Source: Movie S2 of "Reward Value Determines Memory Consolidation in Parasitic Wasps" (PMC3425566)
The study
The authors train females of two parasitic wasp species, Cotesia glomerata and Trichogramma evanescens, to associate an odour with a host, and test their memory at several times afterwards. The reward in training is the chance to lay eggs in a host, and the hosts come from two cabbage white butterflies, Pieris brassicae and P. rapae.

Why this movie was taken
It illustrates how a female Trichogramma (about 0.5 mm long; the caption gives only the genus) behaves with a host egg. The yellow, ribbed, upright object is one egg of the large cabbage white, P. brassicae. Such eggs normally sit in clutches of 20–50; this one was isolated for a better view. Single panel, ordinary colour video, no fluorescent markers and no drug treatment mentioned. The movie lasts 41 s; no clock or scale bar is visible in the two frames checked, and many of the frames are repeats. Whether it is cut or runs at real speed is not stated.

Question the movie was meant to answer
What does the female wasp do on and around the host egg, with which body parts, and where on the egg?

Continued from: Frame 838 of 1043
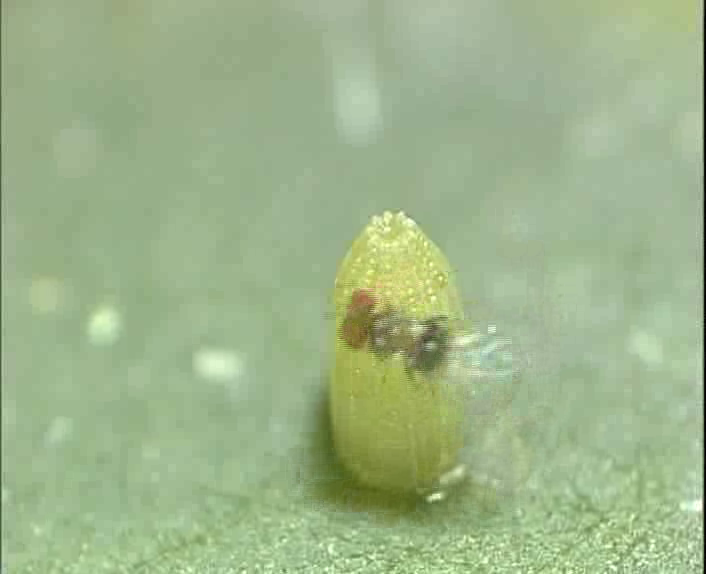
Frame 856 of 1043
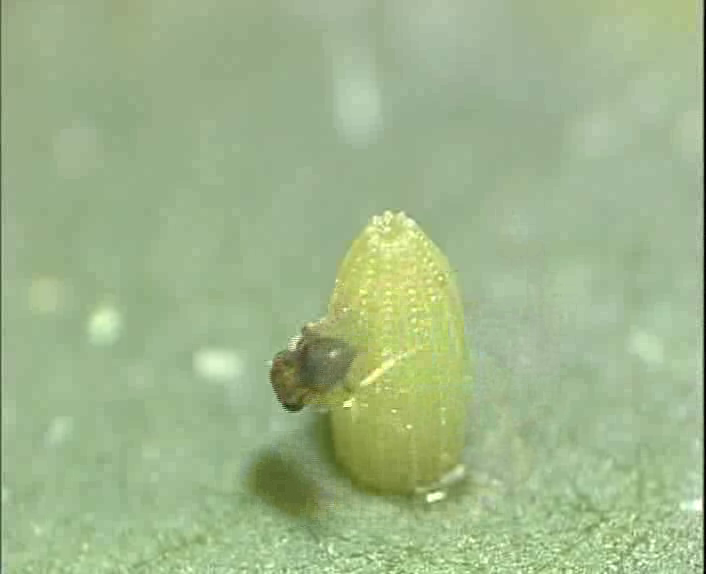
The female completes her strip across the near face and rounds onto the opposite flank, so this second excursion carries her across the egg rather than turning back like the first. In about 0.7 s (if real-time) her head passes the egg's edge, slows while her hind body catches up, then moves on, angled down toward the leaf. Her body foreshortens and her shadow shifts outward over the leaf, as expected if she is following the chorion's curve. Tying this upper strip into her familiar flank fits filling in unsampled surface or searching for a drilling site, though rechecking remains possible.

Short dark leg segments splay against the ribs during the crossing. At the end a long pale streak, probably a trailing hind leg (a wing edge is less likely), reaches back over the near face as an anchor. Her antennae are not resolved, so drumming cannot be judged here. Her rounded abdomen keeps following her head, making drilling very unlikely.

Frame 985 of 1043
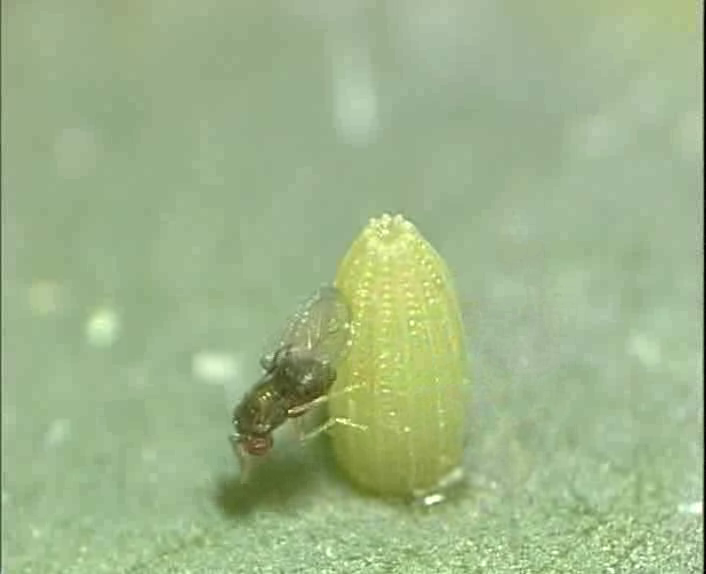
The female stops walking and takes up what is probably a drilling and laying posture, the first sustained one in the film. She turns head-down on the flank she had just rounded and brings the pointed tip of her abdomen to the chorion near mid-height, a hind leg stretched up the ribs. Over about the next second and a half (if real-time) her forebody swings out and tilts away from the egg while the hind end stays against it, as if hinged there. She then holds the place for about 2.7 s.

She is not resting quietly at first. With her feet planted on the ribs, her head, thorax and abdomen rock together against the still egg, by up to about 8% of her body length, and this fades toward the end of the interval. Such rocking fits muscular effort as an ovipositor works at the chorion, though a shift of posture could also move her.

Her wings lean back along the flank. Her antennae now appear to hang from her face toward the leaf, clear of the egg, so any drumming on the chorion has stopped. Sensing has probably passed from antennae to ovipositor, whose tip carries taste sensilla in another parasitoid wasp (PMC4605743). This favours site searching as the purpose of the late laps. The ovipositor itself is hidden or unresolved, and egg transfer cannot be seen.

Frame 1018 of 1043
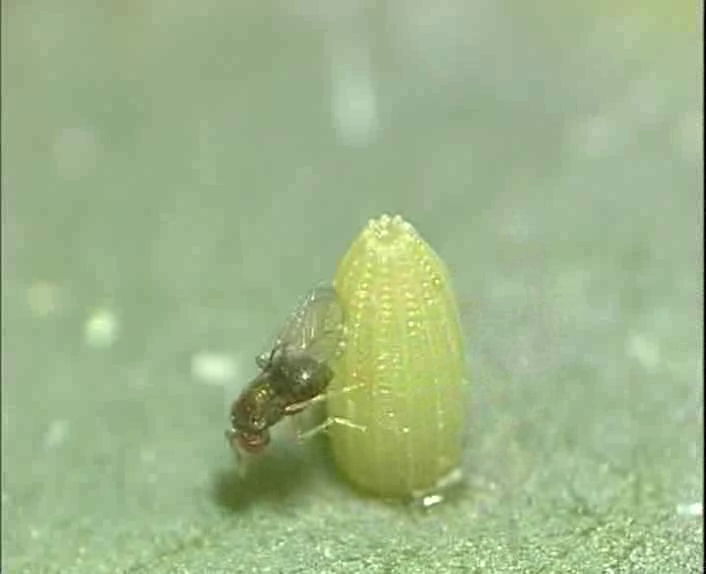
The female keeps her hind end against the flank near mid-height and does not walk on, so this is now by far her longest halt, about 4 s since her body settled if playback is real-time. Her pale legs grip the same points on the ribs, her wings stay leaned back along the egg, and her antennae still hang clear of the chorion, so she is not drumming. The earlier rocking has died away. For about half a second she is almost motionless, then her forebody creeps slightly uphill, by about 4% of her body length, more than the hind end does.

The persistence after that rocking strengthens the case for drilling over a brief probe, since drilling needs the body braced while the ovipositor works through the chorion. The quiet could mean that she has pierced it, that she is pausing, or that she is resting; nothing visible separates these. In Trichogramma, drilling and laying commonly take from tens of seconds to minutes, so she is probably still at an early stage. The ovipositor is not resolved, and no abdominal pumping or change in the egg shows that eggs have been transferred.

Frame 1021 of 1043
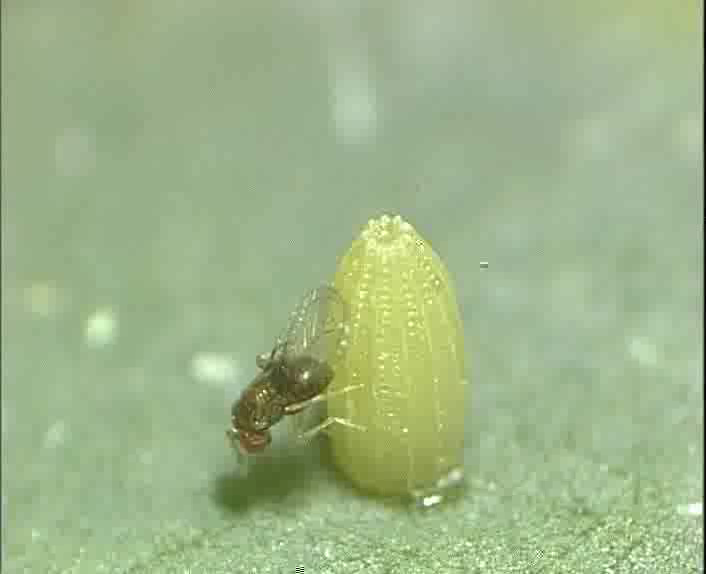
The female does not visibly change what she is doing: her hind end stays against the mid-flank and her pale legs keep the same grip on the ribs. Her forebody remains tilted off the egg with the head toward the leaf. The interval is only about 0.1 s if playback is real-time, so it adds almost nothing to the case for drilling over rest. Any ovipositor strokes would be hidden between abdomen and chorion.

The egg's yellow looks smoother and slightly altered, but this arrives in a single step across the whole scene as the video refreshes, so it is not a host response to being pierced or to injected fluid. The sharper view still shows no ovipositor, and egg transfer remains unseen.

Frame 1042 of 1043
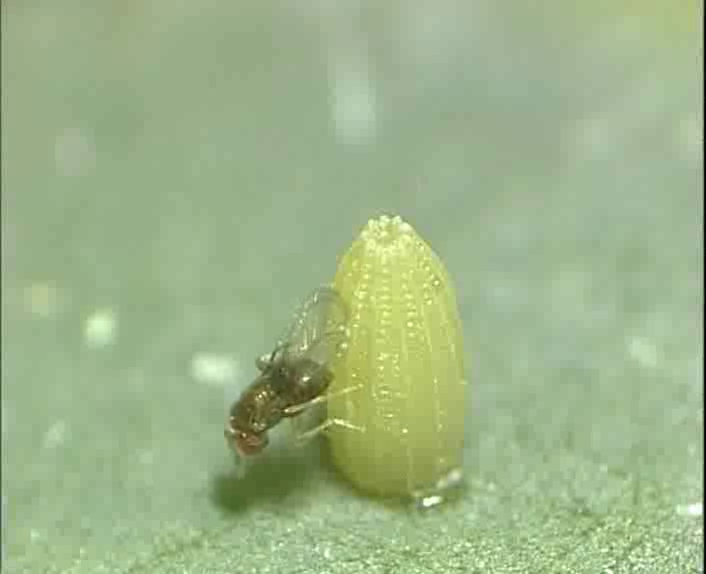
The female does not visibly change what she is doing: she holds the probable drilling posture to the end of the film, so the halt now totals about 5 s if playback is real-time. Her rounded abdomen stays against the mid-flank, her pale legs keep their grip on the same ribs, and her antennae still hang clear of the chorion. Any shift of her head is too small to count as a movement, and the rocking seen when she first settled does not return.

The film therefore ends before the outcome. Her whole sequence, repeated walks over flanks, foot and crown with probable drumming, then a braced halt that began with rocking and the abdomen against the egg, fits host examination passing into drilling. A rest is not excluded, because the ovipositor is never resolved. Neither egg transfer nor withdrawal is seen, so this clip alone cannot show that she received the laying reward used in training.

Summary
A female Trichogramma uses an egg as food for her brood, so she examines it before drilling the chorion; the chemical and size cues she uses are known from other work. Times assume real-time, uncut playback. From about 1 to 35 s she walks almost continuously over the *P. brassicae* egg, circling its girth and foot, running its flanks and crossing the micropylar end (about 15 and 29 s, the second time lingering there for about 1.3 s). Appendages blur ahead of her face, probably drumming antennae, while long legs grip the ribs. One early halt, near 10 s, lasts about 2 s.

She enters the near face twice, from opposite flanks, turning back around 23 s but crossing it around 33 s. Between them, at about 25 s, she turns round at the foot and circles the egg the other way. At about 35 s her abdomen tip meets the mid-flank; her forebody then swings out until she hangs head-down with her antennae off the egg. In this probable drilling posture her body rocks for about 2.5 s and then quietens, and she holds it for about 5 s, until the film ends. Laying is not seen.

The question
The movie answers partly. The female walks over the egg on her legs, covering flanks, foot, near face and crown; this is clear in frames 22, 319, 376, 571, 721 and 838, although her path over the far face is largely hidden. She probably drums with her antennae, but blur rarely separates them from forelegs; the best views of thin appendages ahead of her eyes are frames 567–577 and 817–831. She finally braces her legs and holds her abdomen against one flank near mid-height, neither at the micropyle nor at the foot (frames 885–1042). This is probably drilling with the ovipositor, but the ovipositor, egg transfer and withdrawal are never resolved, so oviposition is not demonstrated.

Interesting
1. The female reverses her circulation and crosses new upper near-face surface before settling. Her late walking may be a search for a drilling site, not a size measurement. Confidence is low to moderate, from one wasp. Track many females in three dimensions and compare paths before accepted and rejected eggs.

2. The female takes her antennae off the chorion when her abdomen settles, and her body then rocks on planted feet by up to about 8% of its length (frames 917–980) before going quiet. Sensing may pass from antennae to ovipositor, whose tip carries taste sensilla in another parasitoid wasp (PMC4605743), and the rocking may be drilling effort. The posture and rocking are clear; what they mean is a guess, since adjusting her stance could also rock her. Film from the side at high speed, and dissect eggs after interrupting females during rocking and during the quiet phase.

3. The female repeatedly visits the egg's foot, where a glistening patch lies (frames 571, 838, 1042). It could be the butterfly's egg glue, carrying host cues, but water or plant fluid is possible and her visits may simply follow her laps. Confidence is low. Wash or transfer the material, analyse it chemically, and compare contact time on treated and control eggs.

